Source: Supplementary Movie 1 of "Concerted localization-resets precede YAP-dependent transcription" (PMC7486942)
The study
The authors use CRISPR to tag the cell's own YAP, a transcriptional regulator that moves between cytoplasm and nucleus, and follow it in live human cells under different signals and perturbations, alongside transcription of its target genes.

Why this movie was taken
It is one of the tests of whether tagged YAP still behaves normally when a known regulator, the actin cytoskeleton, is disrupted. The cells are MCF10A, a nontransformed human breast epithelial line, with eGFP knocked in at the end of the YAP gene. They are treated with Latrunculin B, which blocks F-actin polymerization (1.5 µM in the movie description; the figure legend gives 1.5 µg/mL). There is a single panel; the grey signal is taken to be YAP-eGFP, brighter where there is more of it. The 13 frames run from 0 to 180 min on the printed clock; whether 0 min is just before or just after drug addition is not stated. Scale bar 20 µm.

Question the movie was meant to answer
Does the distribution of YAP between nucleus and cytoplasm change during Latrunculin B treatment, and if so how and when?

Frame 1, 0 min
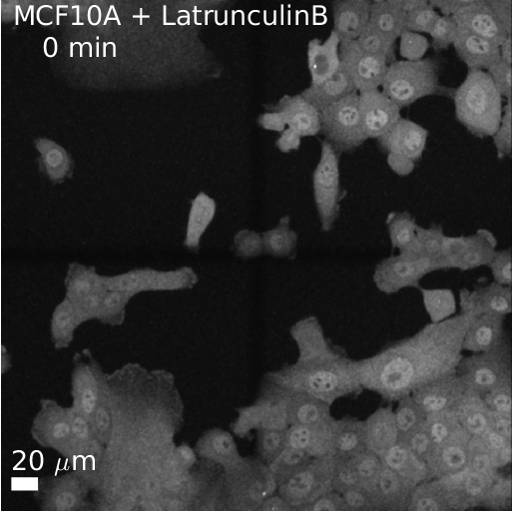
These MCF10A breast epithelial cells keep YAP shuttling between cytoplasm and nucleus, where it works with TEAD factors to switch on growth genes. From other work, actin filaments under tension, anchored at adhesions, favour nuclear YAP, partly by restraining the LATS kinases; LATS phosphorylation lets 14-3-3 proteins hold YAP in the cytoplasm and favours its export. Latrunculin B binds actin monomers, so filaments that turn over cannot be rebuilt, and the movie tests whether endogenous YAP-eGFP responds to that loss.

At 0 min most cells hold more YAP in the nucleus than around it, but only moderately, since the cytoplasm also carries clear signal; this fits a pool in continual exchange. Nuclear YAP fills the nucleoplasm and avoids dark patches, probably nucleoli, as in the large spread cell bordering the gap. The cells are not uniform: a few compact ones show almost no nuclear contrast, and one at the edge of the upper island has a nucleus darker than its cytoplasm. Packed islands still contain many YAP-rich nuclei, so crowding has not excluded it here. Broad, flat cells and a wide ruffled margin suggest that much of the actin still supports spreading, although some edges look retracted or lobed, so an early drug effect cannot be ruled out.

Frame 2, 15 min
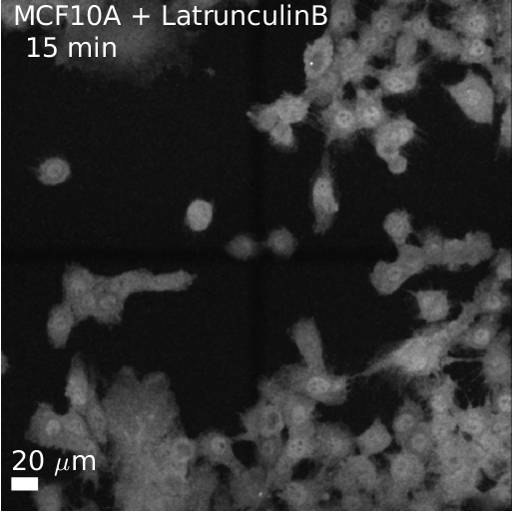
Within 15 min the cells lose their spread shape, while most still hold their nuclear YAP. The large cell bordering the gap has drawn in to a spindle trailing thin tethers, gaps have opened between neighbours in the lower sheet, a lone elongated cell has rounded up, and the ruffled margin has become smooth-lobed. Probably actin turnover can no longer support protrusions, while residual actomyosin tension pulls cells back from adhesions and junctions, leaving retraction fibres. The 0 min cells were therefore largely unaffected or only just exposed.

Nuclear YAP has hardly followed yet. Nuclei that can be followed remain on average about a quarter brighter than the cytoplasm right beside them, as at 0 min, and the large cell's neighbour across the gap keeps a clearly YAP-rich nucleus. In the large cell and parts of the sheet the nucleus is harder to pick out, but the retracted cells have thickened, which adds cytoplasmic signal above and below the nucleus, so this is weak evidence for export. Loss of tension therefore seems to come first, with any change in YAP phosphorylation and transport still to show.

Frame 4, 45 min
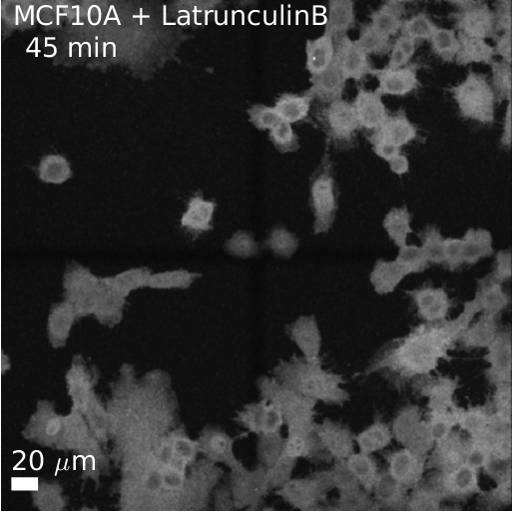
YAP is now leaving the nucleus, in many cells to the point of exclusion. The exit begins between 15 and 30 min, when nuclei that had kept their excess become on average nearly even with the cytoplasm, and by 45 min many are darker than it. The isolated cell far from any neighbour, the three-cell cluster beside the upper island and the square cell above the large one all make this switch by 30 to 45 min. In the isolated cell nuclear signal falls by nearly a third from 15 to 45 min while cytoplasmic signal rises by about a quarter, which favours redistribution over degradation; extra cytoplasm over a nucleus could flatten contrast but hardly invert it. Export probably outpaces import: in fibroblasts, Latrunculin B speeds YAP export [PMC6035388]. Retention of LATS-phosphorylated YAP may add to this.

Most of the shape collapse came earlier. Isolated cells now regain some footprint with spiky margins, yet keep losing nuclear YAP, so exclusion lags the actin failure and does not simply follow cell area. Because the isolated cell responds too, cell contact is not required. The YAP-rich neighbour across the gap has nearly evened out, while one cell beside the broad lobed margin and one in the sheet below that neighbour keep bright nuclei.

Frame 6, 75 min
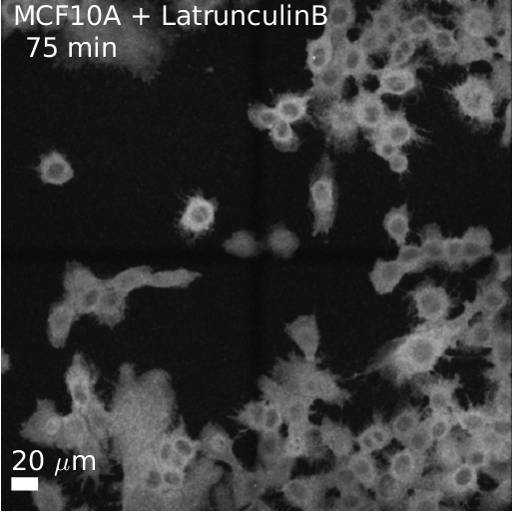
YAP exclusion now spreads to cells that had only evened out by 45 min. The large tethered cell reveals a dark nucleus within bright cytoplasm by 60 min, clearer at 75, and the spiky cell right of the upper island follows. In the small island left of the gap, two central cells, featureless at 45 min, also develop darker nuclei, while those in its elongated arm stay nearly even.

Cell outlines change far less than in the first 15 min, so YAP keeps leaving after the main collapse. Individual cells probably cross the balance between import and export at different times, depending on how much tension-bearing actin they retain and how fast LATS phosphorylates YAP. Some nuclei may also look sharper because cells have shifted in focus or height.

Exclusion is partial: nuclei remain well above background. The cell beside the lobed margin still has a brighter nucleus, though with less contrast, so it may be a slow responder.

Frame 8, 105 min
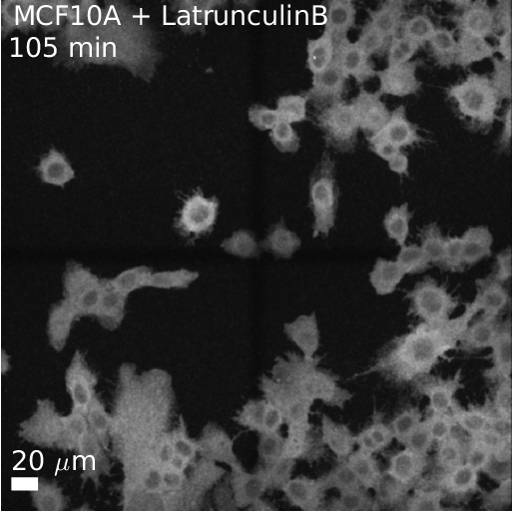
YAP redistribution is nearing a new balance: most nuclei that had darkened stay dark, and several slow responders catch up. The cell beside the lobed margin finally loses its nuclear excess, its bright nucleus fading by 90 min and barely standing out at 105. Exclusion becomes clearer in the spiky cell beside the upper island, and the spindle-shaped cell below that island now shows a dark nucleus within a bright perinuclear rim. Not every cell crosses over. The formerly YAP-rich neighbour across the gap has only evened out, and the sheet cell below it still has a slightly bright nucleus with dark nucleoli. Some slow cells are therefore delayed, while others may be partly resistant. Shuttling probably continues, with cytoplasmic retention and export holding most nuclei low.

A few cells go the other way. One in the upper island loses its dark nucleus by 90 min as its outline becomes broader and more diffuse; a neighbour below it does the same by 105, and so does one cell in the lower-left lobe of the small island, more faintly. Local re-spreading with some YAP return is possible, but a change in height or focus could also hide the nucleus. The upper cell of the three-cell cluster instead turns uniform, compact and smooth-edged by 105; nuclear envelope breakdown at mitosis would also mix the two pools, so none of these is clear re-entry.

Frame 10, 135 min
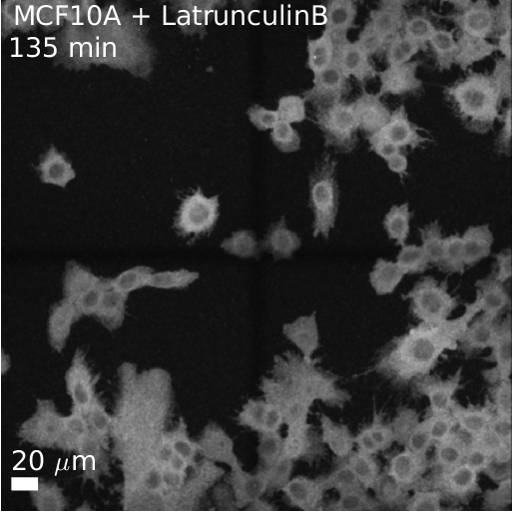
YAP exclusion is holding as a sustained state and reaches one of the slowest cells. The cell beside the lobed margin, whose bright nucleus had just faded, evens out by 120 min and has a nucleus slightly darker than its cytoplasm by 135, so it was delayed rather than resistant. The large tethered cell keeps a dark nuclear disc in bright cytoplasm at almost unchanged contrast, as expected if nuclear YAP has settled at a low level set by continued import against export and cytoplasmic retention. In the small island left of the gap the arm cell nearest the centre keeps a dark nucleus, while the lower-left lobe stays nearly even. The neighbour across the gap also remains even.

In the lower sheet, one cell loses its dark nucleus between 105 and 120 min and becomes a smooth, uniform region, while the dark nucleus of the cell beside it stays in place. A rise or fall of the cell relative to the imaged plane, YAP return, or nuclear envelope breakdown could each give this, and the signal cannot separate them. The upper cell of the three-cell cluster also stays uniform. With these exceptions confined to single cells, there is no sign of general recovery.

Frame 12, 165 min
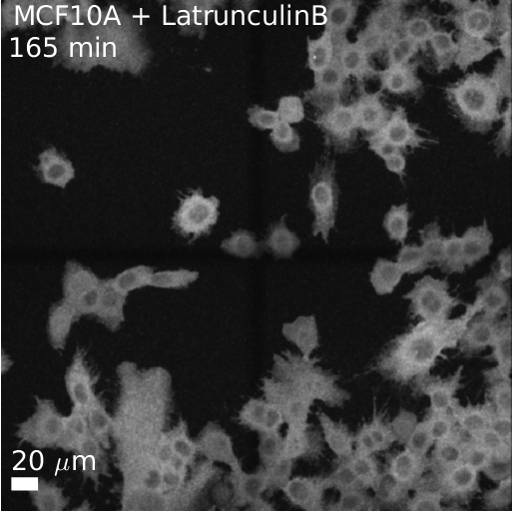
YAP stays mostly cytoplasmic, and cells that seemed to be reversing now show exclusion again. In the upper island, two broad, diffuse cells regain dark nuclei with bright perinuclear rims: the upper one begins by 150 min and is clear at 165, and the one below it follows. These are the cells that lost their dark nuclei around 90 to 105 min, so changing height or focus explains that episode better than lasting YAP return, though brief re-entry followed by renewed export remains possible. The cell beside the lobed margin now shows clear exclusion as well.

In the lower sheet, the cell whose nucleus had already disappeared by 120 min draws into a smooth disc with nearly uniform YAP. It could be rounding in mitosis with its nuclear envelope broken down, or lifting from its neighbours; the signal cannot distinguish these. The upper cell of the three-cell cluster also stays uniform, and in the lower cell of that cluster the dark nucleus is fading slightly. Elsewhere margins remodel only slightly while exclusion persists, suggesting that import, export and cytoplasmic retention remain near balance without sufficient actin tension to restore nuclear YAP.

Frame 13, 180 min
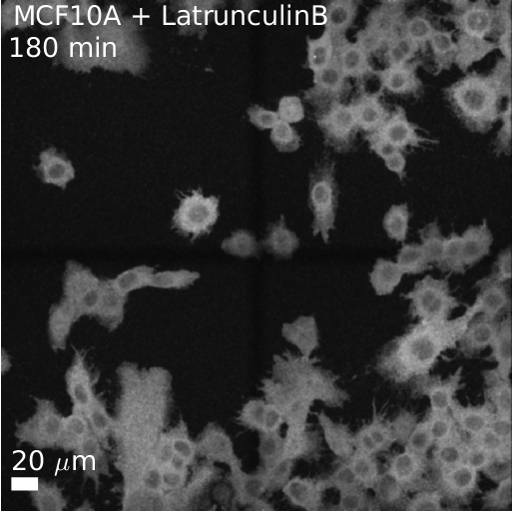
YAP remains mostly cytoplasmic at 180 min, with no general return to nuclei, so the new distribution has held through the last hour with only local change. The large tethered cell keeps a dark nucleus in bright cytoplasm while its thin, already beaded tether toward the gap is reduced to faint remnants and its tip draws in slightly. Residual contractility or weakened adhesion probably drives this slow retraction. Its neighbour on the sheet side keeps a dark nucleus at nearly the same contrast. In the lower cell of the three-cell cluster the nucleus has become almost even with the cytoplasm, a partial local reversal or a change in the plane imaged.

The smooth disc in the lower sheet has become a diffuse, irregular patch, with neither a clear nucleus nor two daughters. Loss of roundness within 15 min suggests a change in height or attachment; the missing daughters say less, because cytokinesis itself needs actin.

Overall, shape collapsed within 15 min, YAP began to leave between 15 and 30 min, exclusion spread mainly from 30 to 105 min, and it then persisted, although the neighbour across the gap and one sheet cell never crossed to exclusion. Tagged YAP therefore responds as expected to actin loss, although this movie shows neither LATS activity nor transcription, and without an untreated control in view it cannot by itself isolate the drug's effect.

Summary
YAP shuttles between cytoplasm and nucleus. From other work, tension-bearing actin favours nuclear YAP, whereas actin loss can release LATS, whose phosphorylation of YAP promotes cytoplasmic retention; in fibroblasts, Latrunculin B also speeds YAP export [PMC6035388]. At 0 min most of these MCF10A cells held moderately more YAP in the nucleus than around it, though a few compact cells were even and one was already depleted. By 15 min spread cells had retracted and sheets had opened gaps, yet nuclei that could be followed still averaged about a quarter brighter than the adjacent cytoplasm. Between 15 and 30 min that excess largely disappeared, by 45 min many nuclei were darker than their cytoplasm, and slower cells followed between 60 and 135 min, including the large tethered cell and the cell beside the lobed margin. Exclusion then largely persisted to 180 min, with a few apparent reversals probably caused by changing cell height or focus. A few cells, including the neighbour across the gap, only evened out. Nuclei stayed above background, so exclusion was partial. YAP thus seems to have moved to a new import–export balance after the cells' mechanical collapse, with no general recovery.

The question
Yes: YAP shifts from mostly nuclear-enriched to mostly cytoplasmic. Comparing 0 with 15 min shows that shape changes before YAP does; 15 with 30 and 45 min shows YAP leaving; 105 min shows that most slower cells have followed, and 180 min shows that it lasts. The movie clearly answers how and when, although cell thickening and focus blur some cells and some never show a clear nucleus. It only partly answers why, since drug timing is unstated and neither actin nor LATS is reported. Movies 3 and 4 of the same study, of MCF10A cells without Latrunculin, help: most nuclei there stay YAP-rich for many hours. One highlighted cell does swing below its cytoplasm and back over several hours, so the near-simultaneous shift of many cells, rather than any single cell's change, points to the drug. In well-isolated cells nuclear signal falls as cytoplasmic signal rises, favouring redistribution over degradation.

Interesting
1. Nuclei seem to shrink in projected area: the large tethered cell's nucleus goes from about 24 µm across at 0 to about 15 µm at 180 min, and other followed nuclei also narrow. Losing actin compression may round nuclei and slow YAP import, alongside LATS signalling. Moderately sure of the shrinkage, since a single plane and bright cytoplasm around the nucleus could exaggerate it, and unsure of its role. Test with 3D imaging of a nuclear marker, LATS inhibition and photobleaching to measure import and export.

2. The lone cell that was elongated at 0 min rounds by 15 min, then regrows with spikes to about 1.6 times its starting footprint, and its summed signal rises about 1.8-fold by 180 min while its typical brightness rises only about a quarter. Rounding alone does not explain this; flattening into the imaged plane, or YAP accumulation, could. The rise is clear, its cause uncertain. Test by summing whole-cell fluorescence through depth, with a volume marker and a synthesis inhibitor.

3. An upper-island edge cell had a dark nucleus at 0 min, other cells switched at different times, and a few never became excluded. Prior tension, LATS activity or ordinary YAP fluctuation may set each cell's starting state and delay. The variation is clear, the explanation a guess. Test by imaging actin and YAP together before and after a timed drug addition.

